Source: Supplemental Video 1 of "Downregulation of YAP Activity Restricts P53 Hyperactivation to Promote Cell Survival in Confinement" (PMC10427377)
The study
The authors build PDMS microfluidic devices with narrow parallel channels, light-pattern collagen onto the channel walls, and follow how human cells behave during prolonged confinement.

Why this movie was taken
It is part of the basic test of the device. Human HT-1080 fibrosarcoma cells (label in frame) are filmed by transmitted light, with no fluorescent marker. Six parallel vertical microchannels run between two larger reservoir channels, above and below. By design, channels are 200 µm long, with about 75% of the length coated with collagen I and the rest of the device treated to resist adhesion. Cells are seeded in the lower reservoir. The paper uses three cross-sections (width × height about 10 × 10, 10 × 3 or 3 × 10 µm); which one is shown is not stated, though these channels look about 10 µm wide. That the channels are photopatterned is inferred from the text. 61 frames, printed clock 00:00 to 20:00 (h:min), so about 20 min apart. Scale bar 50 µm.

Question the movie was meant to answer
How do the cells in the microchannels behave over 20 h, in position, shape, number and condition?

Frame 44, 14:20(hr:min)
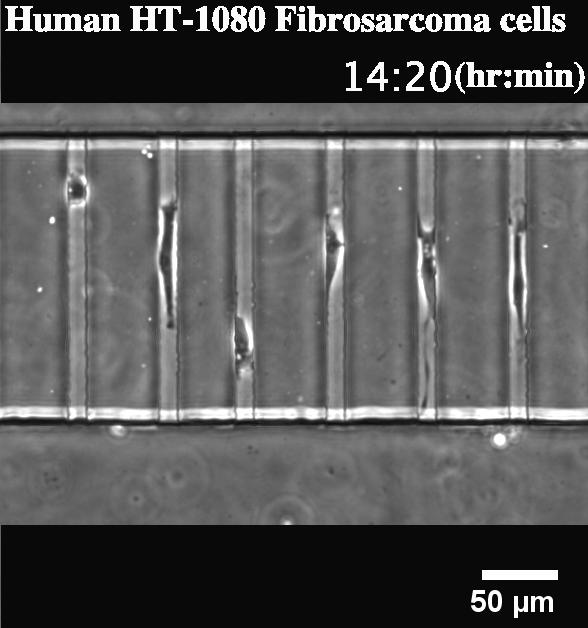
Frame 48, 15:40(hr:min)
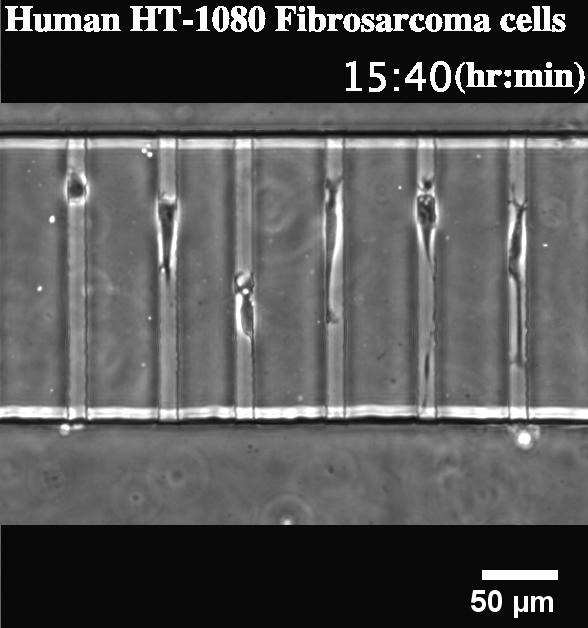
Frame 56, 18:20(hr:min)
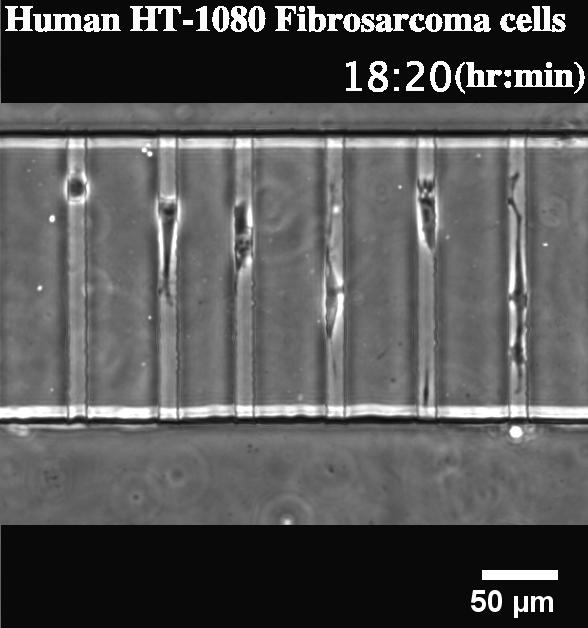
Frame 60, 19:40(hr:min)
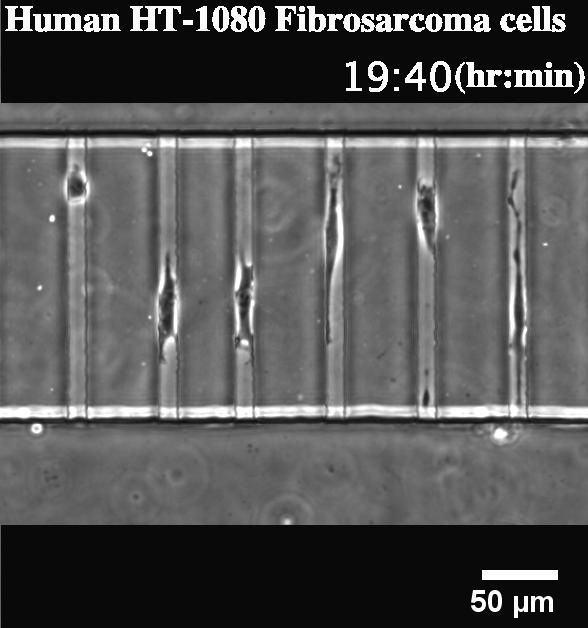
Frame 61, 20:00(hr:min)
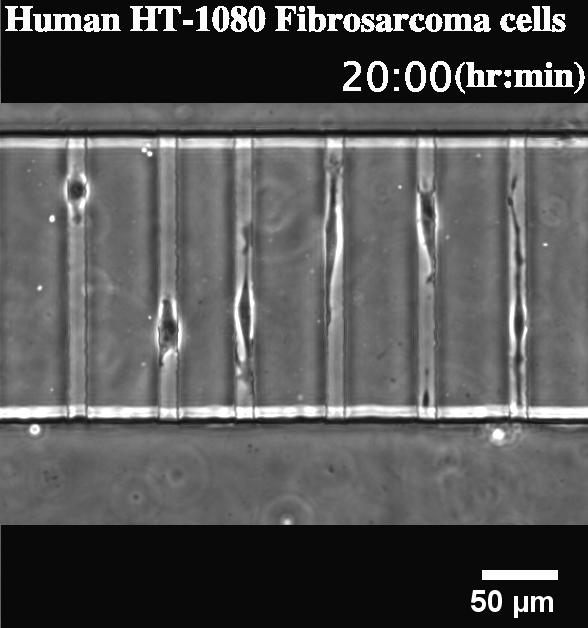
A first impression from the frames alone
A migrating cell leaves a large piece of its rear behind, and the piece condenses and shifts on its own. Seen: the cell climbs while a tail holds near the lower mouth. From about 15:00 a gap with no visible strand separates body and tail. The piece persists for about 5 h, moves its bulk toward the mouth around 17:00-17:20 while the cell stays up-channel, and ends as a compact dark body. Established: rear adhesions can outlast the membrane bridge, and enucleated fragments can keep actomyosin activity. Inference: a confined track with a non-adhesive far end may let the front pull hard enough to cut the cell. The directed shift and long persistence make this more than passive debris.

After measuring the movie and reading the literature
Crawling cancer cell leaves behind a shape-shifting piece
In one narrow channel, a crawling human cancer cell left part of its tail behind, and over the next hours the stranded piece moved its bulk between two fixed spots about 18 µm apart, changing from two beads to one spindle and back.

Three tests that the full claim needs cannot be run on this movie: a membrane dye for severing, a nuclear label, and fast actin imaging for the force. What follows is one event, in 1 of 6 channels and 1 of about 14 departures from the lower mouth.

A cell that crawls must let go at the back. In the fifth channel one HT-1080 cell apparently did not. From 13:40 it climbs with a thin tail still held near the mouth (frames 42-44). The tail is continuous with the body, and no second cell had been in the channel for hours, so the piece belongs to this cell. The share of gap rows with a visible strand falls from 1.00 at 14:00 to 0.15 at 16:20 and 0.00 at 16:40; empty-channel frames give 0.00-0.16. Separation is gradual and later than the first reader said. A 100 nm fibre would still escape this image.

The piece covers about 11-15% of the cell's projected area. Its bulk sits at either of two nearly fixed spots about 18 µm apart. At 16:20 it is almost wholly at the upper one (integrated darkness 2433 against 146), by 17:20 mostly at the lower (781 against 2899). It shows two beads at 17:20-17:40, one spindle at 18:00-18:20, then two beads to 20:00. Drift is at most 1.5 px against 24-30 px moved, and sharpness of fixed texture does not follow the shape. Against a simple transfer of mass, total darkness is not conserved (2.4-4.3 thousand).

The best reading is rear-detachment failure leaving a probably nucleus-free piece with fluid contents. Whether contraction or surface tension moves the contents is open; fixed sites and reversible beading suit tension at least as well, so "more than passive debris" is only partly supported. The proposed cause, a pull at the non-adhesive end, is not supported: the neck was thin while the front was mid-channel, and about 19 arrivals at that end gave one such piece.

Neither other movie shows it, but tighter channels make them weak tests. The source paper uses the movie only for entrapment; Figures 1, 2, 3 and 6 and two supplement pages show no such piece.

The kind is known: in Bartonella-infected endothelial cells a failed rear breaks off and the fragment migrates for hours, through RhoA-ROCK. Migrasomes on pearling fibres are smaller relatives. Left as new is the two-site switching in one uninfected cell's piece. The deciding experiment is membrane, nuclear and LifeAct labels at one minute or faster, with and without ROCK inhibition after separation.

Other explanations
1. Hidden thin tether, so not severed. For: fibres of about 100 nm are below resolution, and the last strand ran along the dark wall. Against: no signal in lumen or wall in frames 56-58 and 61. About 0.2.
2. Separate small cell, or a reservoir cell's protrusion. For: the lower bead abuts the bright mouth band, which hides detail, and an edge feature appears below the mouth in frames 57-61 (deviation 8.9-11.1). Against: the piece begins as this cell's tail; the reservoir just below is quiet in 43-56 (2.8-6.5), when the main shift occurs. About 0.04.
3. Apoptotic body or inert debris. Against: the parent cell stays motile to 20:00; the piece re-forms a spindle and re-beads at the same spots. About 0.03.
4. Passive tension-driven flow versus active contraction (both fit a left-behind piece). Passive: fixed sites, reversible beading. Active: abrupt transfer in 40-60 min, hours after the neck thinned. Passive 0.6, active 0.4; not separable at 20 min per frame.
5. Drift or focus artefact. Drift is at most 1.5 px against 24-30 px moved; focus does not track the shape. About 0.02.
6. Fluid flow pushing the piece. The upper bead stays fixed; flow cannot be fully excluded.

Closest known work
Nearest, PMC4063953 (passages opened): endothelial cells infected with a Bartonella mutant fail to retract the rear, the thin connection breaks, and "the fragment left behind migrated on the substrate for a few hours and then came to a halt". Same: rear failure, thinning neck, break, a piece mobile for hours then at rest. Different: infected endothelial cells on open substrate, repeated events. What is left as new: one uninfected HT-1080 cell in a channel, and the two-site bead/spindle switching.
PMC7842913 (passages opened): BepC causes such fragmentation through GEF-H1 and RhoA-ROCK. Different: bacterial effector.
PMC7617726 (passages opened): retraction fibres about 100 nm thick, migrasomes 0.5-3 µm lasting hours, tension-driven pearling; premigrasomes can shrink back into the fibre. Same kind of beading; the piece here is much larger (up to about 25 µm long).
PMC11473597 (passages opened): migrasomes and retractosomes (50-250 nm); same differences.
PMC12404997 (passages opened): rear actomyosin and anillin/Ect2 in confined migration; no severed rear in the passages found.
PMC4552846 (abstract only): needle-cut anucleate fragments bleb; cut artificially.
PMC7806483 (abstract only): neutrophil-derived trails.
Older papers on rear detachment and fragment release are recalled only; one search did not find them.

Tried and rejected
Integrated darkness of the whole lower channel was contaminated by the wall and parent tail (centroid jumps in frames 53, 54, 59) and was replaced by an inner strip and row-resolved peaks. Thresholded components of about 110 µm² at the right wall appear in every frame and were ignored. Video 3, channel 3, frames 14-22: two large bodies separate, one leaves by the top; better explained as two cells. Specks in channel 3 of the main movie, frames 35-43: a few pixels, not counted. Channel 5, frames 3-5: two cell-sized bodies, so two cells or a division. Detached strands in channels 4 and 6: 3-5 frames, not persistent. Focus change as the cause of the bead/spindle switch: tested and not supported.

